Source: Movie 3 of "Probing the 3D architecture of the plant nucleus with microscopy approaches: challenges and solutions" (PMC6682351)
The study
A review of ways to image plant nuclei in 3D and over time, with case studies. In one, the authors film nuclei in intact, living, growing Arabidopsis roots on a spinning disk confocal microscope. Their program TARDIS segments images during acquisition and moves the stage to keep the sample in view.

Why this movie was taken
It appears to be one of the two example TARDIS time-lapses (Supplemental Files 1 and 2; 7 h, one time point every 10 min); which of the two is unsure. The clock (hours:minutes) runs from 00:00 to 07:00. The single grey channel is a fluorescent chromatin reporter marking nuclei, probably H2B-RFP as in the paper's related spinning disk figure, but this is not stated for the movie. No heat treatment is mentioned for these 7 h examples. The image occupies part of a larger black canvas, and its position on the canvas differs between the first and last frames, probably because of stage repositioning or frame registration. No scale bar is visible.

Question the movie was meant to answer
Can individual nuclei be followed for hours in a growing root, and what happens to their position, shape and chromatin over that time?

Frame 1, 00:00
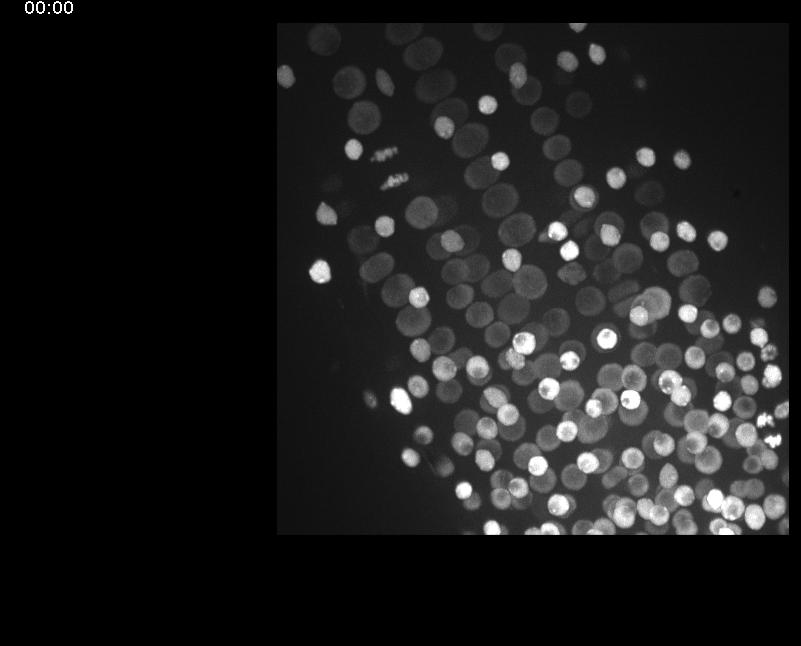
This is a living Arabidopsis root, with cell walls and cytoplasm unlabelled and chromatin made visible by a fluorescent reporter, probably H2B-RFP. If it is H2B, the reporter sits in nucleosomes, so it outlines nuclei in interphase and chromosomes in mitosis. Roots grow by dividing meristematic cells, whose daughters stay in files fixed by shared walls and later elongate, often endoreduplicating. The experiment asks whether individual nuclei can be followed through this for seven hours.

The tissue is proliferating at the start. Near one flank, two parallel, ragged chromatin bars are most likely separating sister chromosome sets in anaphase, and a similar bright pair lies at the opposite edge. A few speckled nuclei nearby may be condensing chromatin, though this is uncertain.

Most other nuclei are rounded and in interphase, many with a dark hollow where the chromatin reporter is excluded, consistent with a nucleolus. Closely packed nuclei in one region suggest small meristematic cells; the wider spacing elsewhere suggests larger or differently arranged cells. Compact bright nuclei overlap larger dim ones, suggesting several tissue layers viewed together. The dim ones may hold more dilute chromatin, express less reporter or lie deeper; brightness alone cannot establish ploidy.

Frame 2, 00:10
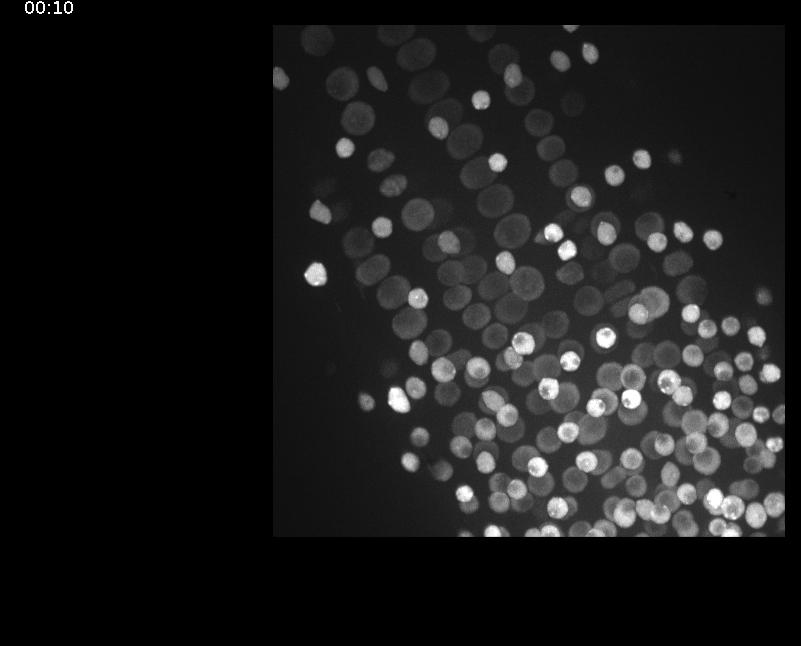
Both dividing cells have finished separating their chromosomes and are rebuilding daughter nuclei, confirming the earlier anaphase reading. On the near flank, the ragged bars have become two mottled ovals about as far apart as before, so that cell was probably already in late anaphase or telophase. At the opposite edge, the sister sets have moved roughly half as far apart again and rounded up, still bright and compact, as expected if that cell started from an earlier stage.

In other plant cells, spindle microtubules pull and push the sister sets apart, then chromatin loosens as nuclear envelopes reform while a phragmoplast builds the new wall between them. None of that machinery is labelled here.

The speckled nucleus near the opposite edge has nearly faded from view, most likely by leaving the imaged depth, so its suspected prophase remains untested. Most interphase nuclei keep their neighbours and nucleolus-like hollows, making them easy to follow across ten minutes.

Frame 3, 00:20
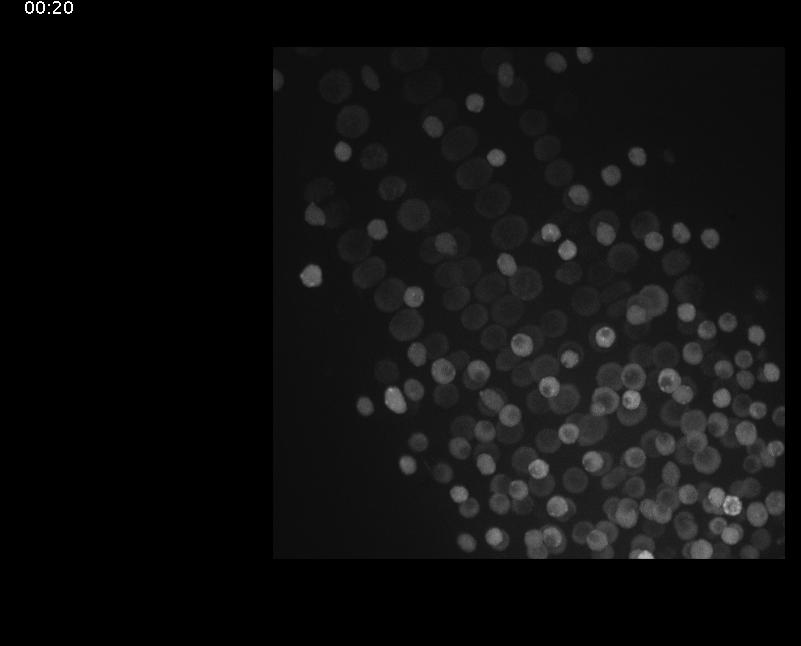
A cell in the crowded part of the root is probably condensing its chromosomes for mitosis. Its nucleus already held bright specks at 00:10; now its chromatin is clumped, knobbly and clearly brighter than its neighbours, fitting prophase, when condensin compacts chromatin. A visible chromosome plate or sister sets would confirm this.

In the near-flank pair, the daughter nuclei are rounder but still mottled, and about a quarter farther apart. That suits chromatin decondensation and post-mitotic nuclear repositioning, though a small tilt may contribute to the spacing.

Nearly all nuclei dim together while keeping their outlines and neighbours, so exposure or display scaling is more likely than simultaneous chromatin loss. A few compact nuclei fade more than those around them, probably by leaving the imaged depth. The whole root swings by a little under 1°, and nuclei already lie about 0.6% farther apart along its axis than ten minutes before, against 0.3% across, so a slow elongation is probably under way beneath the swing. Individual nuclei remain easy to follow.

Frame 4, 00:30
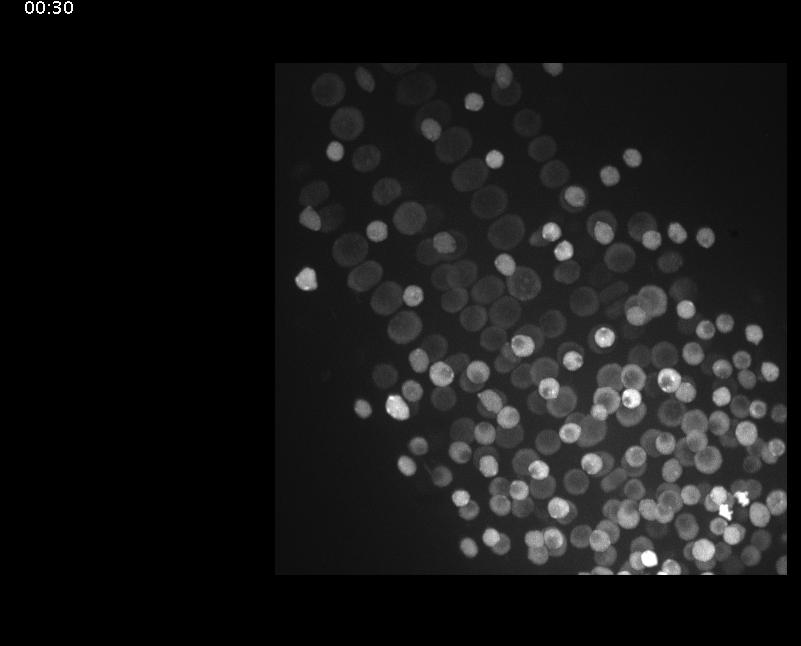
The suspected prophase cell in the crowded region has entered anaphase, confirming the earlier reading. Its single clumped nucleus has been replaced by two intensely bright, ragged chromatin masses, placed almost symmetrically about its former position and roughly one nuclear diameter apart. Envelope breakdown, chromosome alignment and the start of separation must therefore fit between these frames, so the cell was probably already in late prophase at 00:20. The projections look like trailing chromosome arms, which spindle microtubules, unlabelled here, would be pulling apart after cohesin cleavage.

The sister sets separate roughly across the root's apparent long axis. If the projection is not misleading, the new wall would widen the tissue or add a cell file rather than extend one.

A compact, very bright nucleus at the field's edge is now fully visible, but its smooth outline does not reveal a mitotic stage. Interphase nuclei brighten together and keep their neighbours, supporting an imaging cause for the earlier dimming.

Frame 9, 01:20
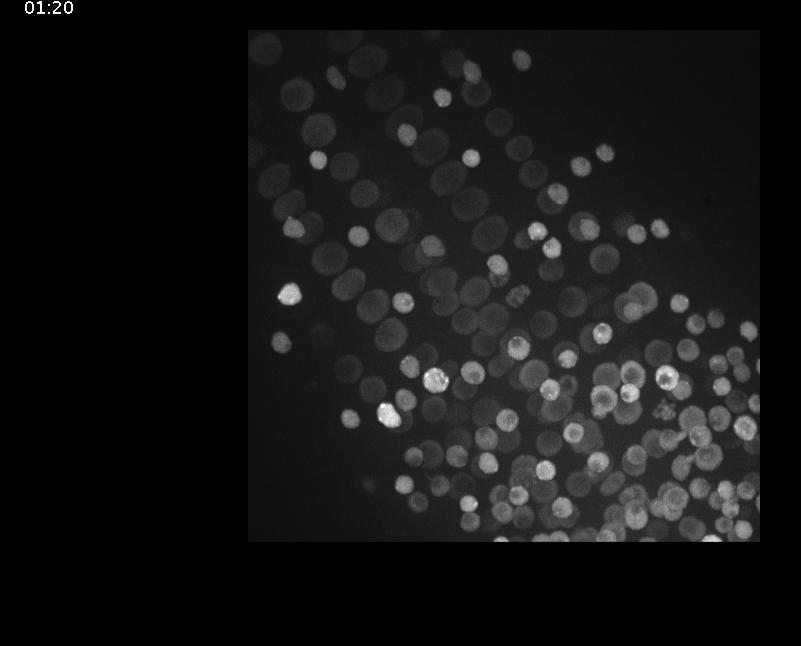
The root keeps producing cells while the tissue itself lengthens. The daughters of the 00:30 anaphase had rounded up by 00:40, still speckled, and smoothed over the next twenty to thirty minutes, so chromosome packing unwinds quickly. A cell beside them formed a compact chromosome mass at 00:40 and parted its sister sets by 00:50, again mainly across the root axis.

Mitosis has also reached the larger, dimmer nuclei, so at least some of these belong to cycling cells. One, already textured at 00:30, condensed into irregular chromosomes by 01:00 and had parted by 01:10, one sister set partly hidden behind a compact bright nucleus; both are now mottled daughter nuclei. In the crowded region, another cell's chromosomes lined up as a bar at 01:10 and have now separated along the file. A neighbouring cell shows a loose cluster of chromosomes without a nuclear outline, fitting prometaphase, after envelope breakdown.

Nuclei tracked along the root's axis are roughly 3% farther apart, while cross-axis spacing does not change. This suggests cell elongation guided by anisotropic walls, on top of a swing of about 3°, although tilt could contribute.

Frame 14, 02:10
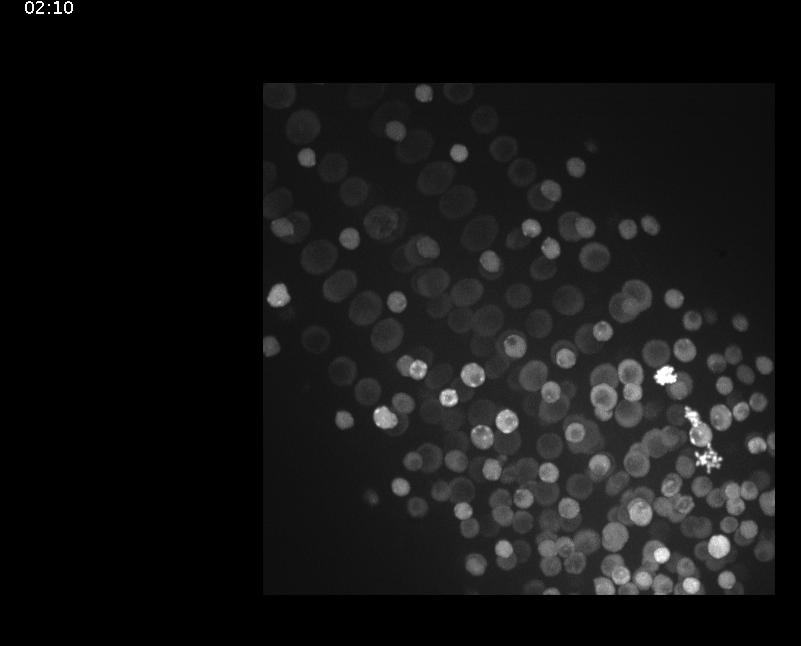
The meristem is dividing asynchronously, and single cells can now be followed through mitosis. Near one flank, a speckled nucleus at 01:20 had compacted by 01:30 and split into two chromatin bars by 01:40; its daughters now lie side by side as small, rounded nuclei. In two crowded-region cells, a bright chromosome plate gave way to paired daughter sets within ten minutes, so alignment and separation are fast.

Prophase is slower: a bright nucleus kept its nucleolus-like hollow until 01:50, then became a tight, lumpy mass, suggesting that gradual condensation precedes abrupt envelope breakdown.

The two ragged masses flanking a speckled nucleus are probably not sisters, because each replaced its own nucleus since 02:00. The spiky one fits prometaphase. The loose cluster noted at 01:20 gave way by 01:30 to a dim, mottled nucleus with a fainter partner beside it; these are probably its daughters, at different depths.

Tracked nuclei are another 3% or so farther apart along the root but hardly across it, again consistent with directional cell elongation.

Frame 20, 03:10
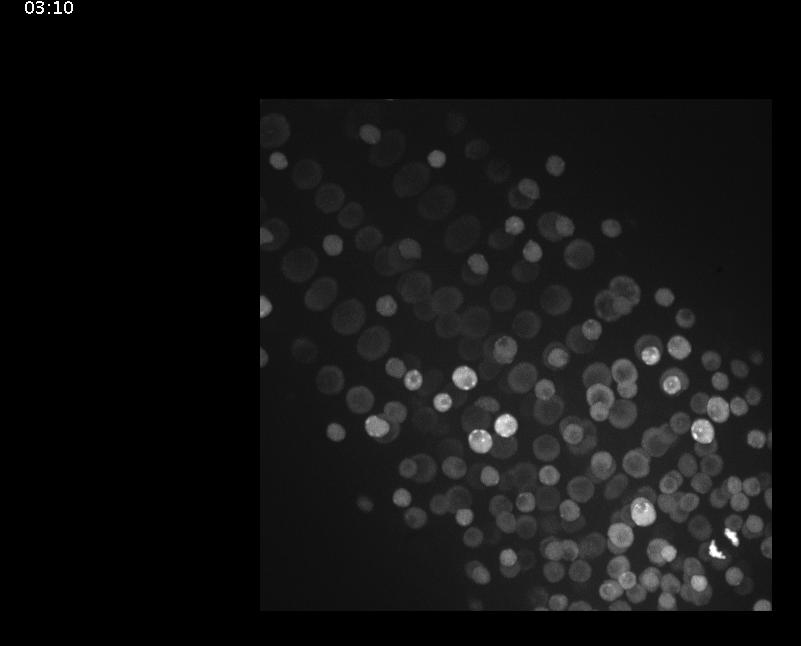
Several cells completed mitosis, and their outcomes settle earlier readings. The two ragged masses flanking the speckled nucleus were separate cells dividing in step: by 02:20 each had become its own pair of small chromatin sets, one pair parting along the root and the other across it. The nearby lumpy chromosome mass also split by 02:20, and its daughters were rounding up by 02:30. They remain small with bright internal specks, so decondensation is still incomplete.

In the sparser region, a large, dim nucleus became a ring of chromosomes, then separating sets, then paired nuclei within about thirty minutes. Those daughters lie along their file, so this division adds to its length. A fainter nucleus overlapping it probably divided at the same time, since a fainter, deeper set accompanies each sister set at 02:30. A crowded-region cell, bright for much of the hour, condensed into a compact mass at 03:00 and is now in anaphase across the root axis.

Several speckled nuclei stayed intact throughout, so specks alone do not predict imminent mitosis; some may be chromocentres.

Axial spacing grew about 3% overall, more in the sparse region than the crowded one. This fits division-rich tissue grading into elongating cells, though tilt could contribute.

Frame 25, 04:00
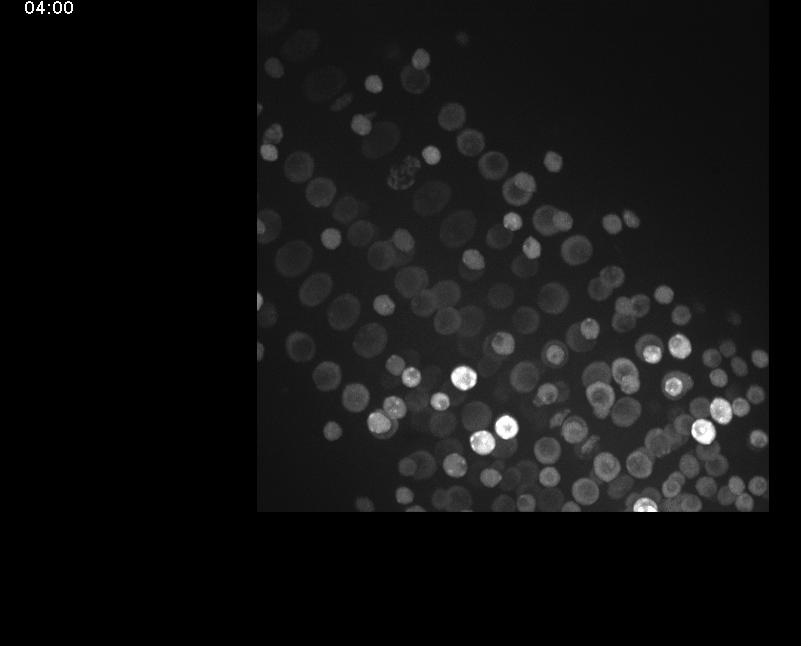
A cluster of mitoses now involves several large, dim nuclei, showing that a weak chromatin signal does not mean a cell has left the cycle. Near the flank, two overlapping nuclei formed knobbly metaphase plates lined up end to end by 03:20, parted along the root by 03:30 and had become four daughter nuclei by 03:40, around a small nucleus that stayed intact. Both divisions lengthen their files.

Two dim neighbours in an inner file formed plates together by 03:50 and have since separated, though overlap hides some sister sets. Such local near-synchrony could reflect shared ancestry or chance. In the sparse region, another dim cell went from plate at 03:50 to parted sets now, one half hidden behind a bright nucleus, and a neighbour has become a loose ring of chromosomes, fitting prometaphase.

Several very bright, speckled nuclei remain intact, but three of them have brightened steadily since about 01:20 while most nuclei faded, so they may be accumulating reporter ahead of division. Another long-bright nucleus has instead dimmed, so the rise, more than brightness itself, may be informative. Axial spacing grew another 3%, against under 1% across, consistent with continued anisotropic growth.

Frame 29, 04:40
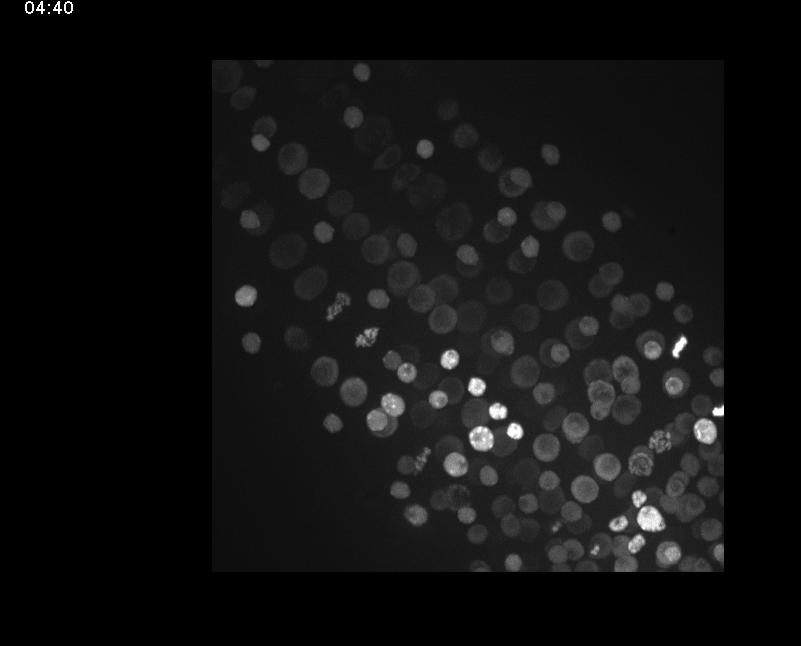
The root has entered a burst of mitoses, often in neighbouring cells of one file. Two of the brightest nuclei, still hollowed by a nucleolus-like gap at 04:00, had compact chromosome masses by 04:10 and parted sister sets by 04:20. Their four daughters are now rounding up in a row, so these divisions lengthen the file. Two more adjacent cells formed plates by 04:30 and have since separated, one daughter probably hidden behind an intact bright nucleus.

Another bright nucleus stayed round until 04:30 and is now a plate across the file. The two brightest cells divided after hours of gradual brightening, which supports a rise in reporter ahead of mitosis, though a third that brightened beside them still waits.

Dim cells show the same pairing. Two neighbours in the sparse region each hold clumped chromosomes, while in the crowded region a loose cluster, probably prometaphase, adjoins a prophase-like nucleus. Shared ancestry, and so similar cell-cycle timing, is a likely guess. The 04:00 prometaphase ring became a plate by 04:10 and now appears as two daughter nuclei along the file. Axial spacing grew about 2–3%.

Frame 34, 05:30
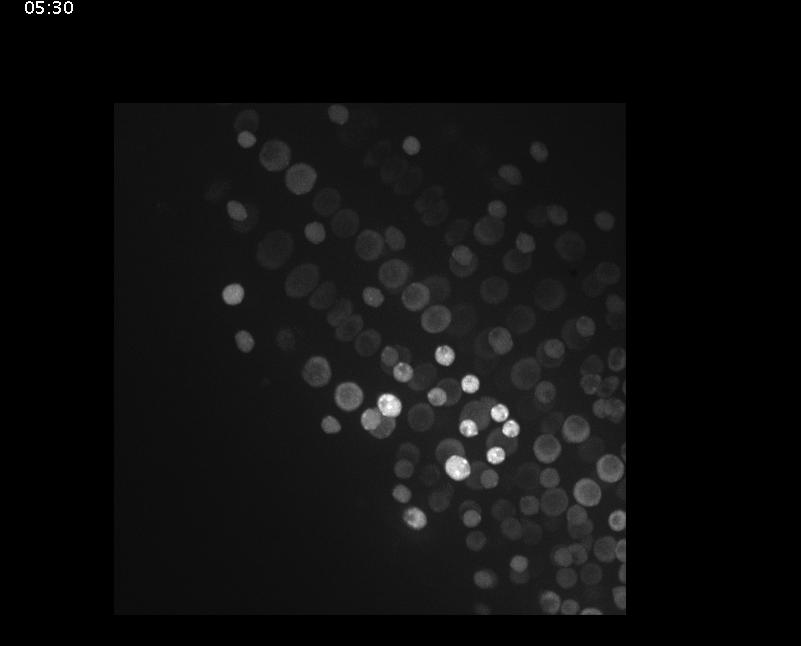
The burst of mitosis passes through patches of neighbouring cells, then subsides in the tissue still in view. Four adjacent dim nuclei, intact at 04:50, all became loose chromosome clusters by 05:00. At 05:10 they ranged from cluster to plates to parted sets, one pair lying mainly across the root axis, and by 05:20 paired daughters filled the group. Such tight synchrony strengthens the guess of shared ancestry, though signalling between neighbours could contribute.

In the sparse region, two large dim neighbours, intact at 04:40, held a plate and a loose cluster at 04:50 and parted by 05:00, leaving four daughters in a row next to those of the 04:20 division, so mitosis ran through adjacent cells of one file. The 04:40 pairs also finished: the prometaphase cluster and its prophase-like neighbour formed plates by 04:50 and split by 05:00, while the two clumped sparse-region cells left their own row of four. The bright nucleus that had waited beside its divided neighbours compacted by 04:50 and parted along its file by 05:00. Daughters of bright cells stay bright and those of dim cells dim, so brightness probably also reflects lineage, layer or reporter level.

No clear mitotic figure remains, but repositioning removed part of the crowded region. Axial spacing grew about 4%, with almost none across.

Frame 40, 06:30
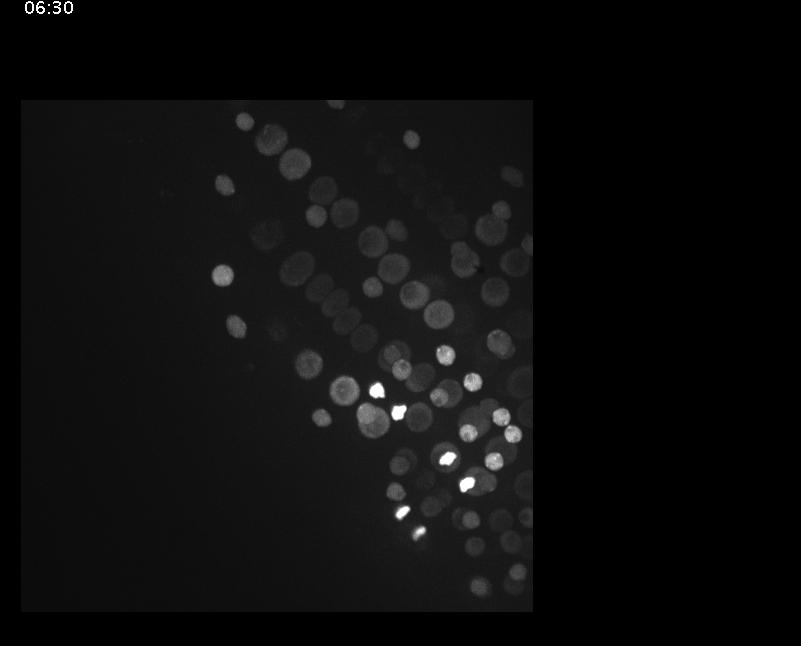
Mitosis resumes after the lull: three bright cells divide almost in step. They had not simply waited: since about 04:00 the reporter signal in each had roughly doubled, while a typical nucleus faded by about a third. Their nuclei stay rounded until 06:00. By 06:10 two have resolved into thick chromatin clumps with ragged outlines, fitting late prophase, while the third looks less advanced. All three hold compact, roughly plate-like chromosome masses by 06:20 and separated sister sets now.

The slow rise probably means that the cells were adding tagged histone, as chromatin replication in S phase would allow, and then stayed in G2, though movement toward the focal plane could contribute. The sharp brightening at 06:20 is different: the chromatin covers about half its former area, so it probably reflects packing, not new reporter. Smaller daughters of earlier bright divisions remain speckled and intact.

All three cells separate their chromosomes along their files, so these divisions add cells lengthwise. Because they are not immediate neighbours, and at least one lies in another file, recent shared ancestry explains this synchrony less well; a regional cue or chance is possible. Axial spacing grew about 5–6%, with little change across.

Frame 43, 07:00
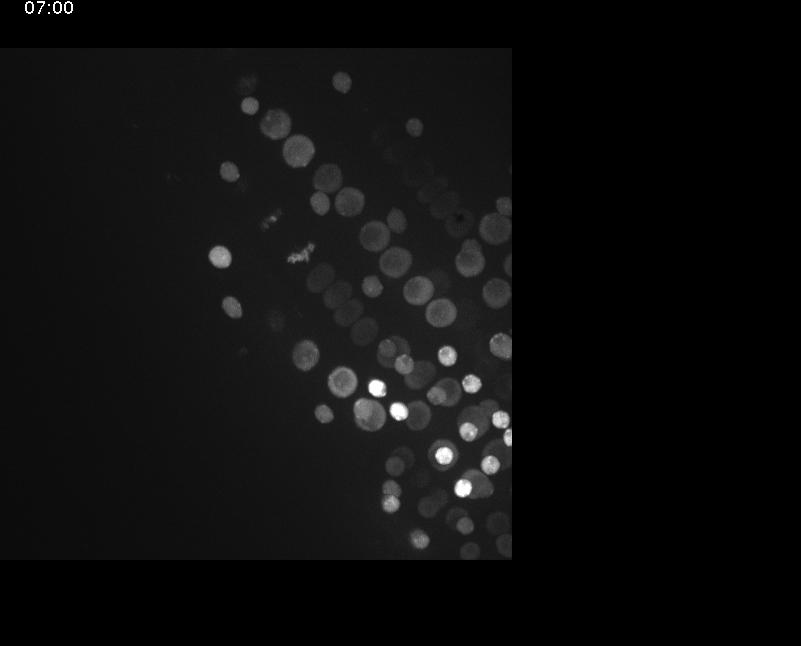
Mitosis finishes in the three bright cells and begins in two dim ones. The separated sister sets have rounded into daughter nuclei, but unequally. The outermost pair is already mottled and much dimmer by 06:40, and by 06:50 its nuclei lie roughly two-thirds farther apart before their spacing levels off, one now beside an older nucleus. The other pairs stay compact and bright, with little to moderate extra separation. Chromatin loosening and nuclear repositioning thus probably vary between cells, perhaps with cell length.

In the sparse region, two large neighbours in one file keep nuclear outlines until 06:50, their chromatin already coarsening, then appear at 07:00 as ragged chromosome clusters, consistent with prometaphase or early metaphase after envelope breakdown. Both clusters stretch across the file, so their divisions would probably lengthen it. The smaller oval nuclei next in line, daughters of the pair that divided by 05:00, remain intact, so adjacent pairs of one file have entered mitosis about two hours apart.

Axial spacing grew another 2–3%, with almost no change across, while the root swung back by about 2.5°. Over seven hours, many nuclei remain traceable through division, while growth and repositioning carry others from view.

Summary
The root meristem adds cells by mitosis while elongation spreads its nuclei along the root. A chromatin reporter, probably H2B, outlines interphase nuclei and then chromosomes as they condense, align and separate. Spindle, envelope and walls are unlabelled. Two anaphase-like cells at 00:00 had formed daughter nuclei by 00:10. At least 40 divisions followed, half of them between 04:00 and 05:20: chromatin condensed over tens of minutes, but plates often became sister sets within one 10-minute interval. From about 02:10 neighbours often divided in step, including four dim cells at 05:00–05:20. After a lull, three bright cells whose reporter signal had roughly doubled since 04:00 divided at 06:10–06:30. Two dim cells entered mitosis by 07:00. Of 21 sister pairs measured, 16 parted within 20° of the file axis; five, all in the crowded region, parted mainly across it. Compounded over the intervals, axial spacing grew by about 30%, with about 1% across. This fits anisotropic cell elongation; tilt alone is unlikely to give so steady a stretch. The root also swung by about 10° by 03:10, then partly back.

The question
Largely yes, within limits. Many nuclei can be followed for hours and through division: bright nuclei intact at 03:10 had rows of daughters by 04:40. Tracking fails when growth or repositioning moves nuclei out of view; much of the crowded region is gone by 07:00. Overlapping layers also hide some sister sets. Nuclei mostly keep their neighbours while spreading axially. Interphase nuclei usually stay round to oval, whereas dividing cells show chromatin condensation, alignment, separation and unequal decondensation (00:20–00:40, 04:00–04:40, 06:10–07:00). Without a scale bar or depth series, absolute sizes and volume changes cannot be measured, and brightness cannot reveal ploidy.

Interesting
1. Neighbouring cells divided almost together (02:20, 03:30, 04:10–05:20). Eleven close pairs parted within ten minutes of each other, against about three expected when the division times are shuffled among the cells. In other work, division intervals in this part of the root range from 10 to 54 hours (PMC6446972), so such timing is not simply a fixed clock. The cells may be recent clonal relatives, or may respond to a local cue. The clustering is clear, the cause uncertain. Clonal marking, longer tracking and several roots would test this.

2. Several nuclei brightened for about two hours or more before dividing (01:20–04:10, 04:00–06:10), while most nuclei faded and one long-bright nucleus dimmed without dividing. They may be adding tagged histone through S phase and into G2, or moving into better focus. Good confidence in the rise, low in the phase. A cell-cycle reporter such as PlaCCI, with depth stacks, would distinguish these.

3. In the crowded region, sister sets separated mainly across the root axis at 00:30, 00:50, 02:20, 03:10 and 05:10. Such divisions could add files or layers, as when epidermis/lateral root cap initials alternate their division planes (PMC6446972), or projection of a curved tip could mislead. Moderate confidence in the orientation, low in its role. Plasma-membrane labelling with 3D segmentation and tissue-identity reporters would show the new walls and the tissue involved.

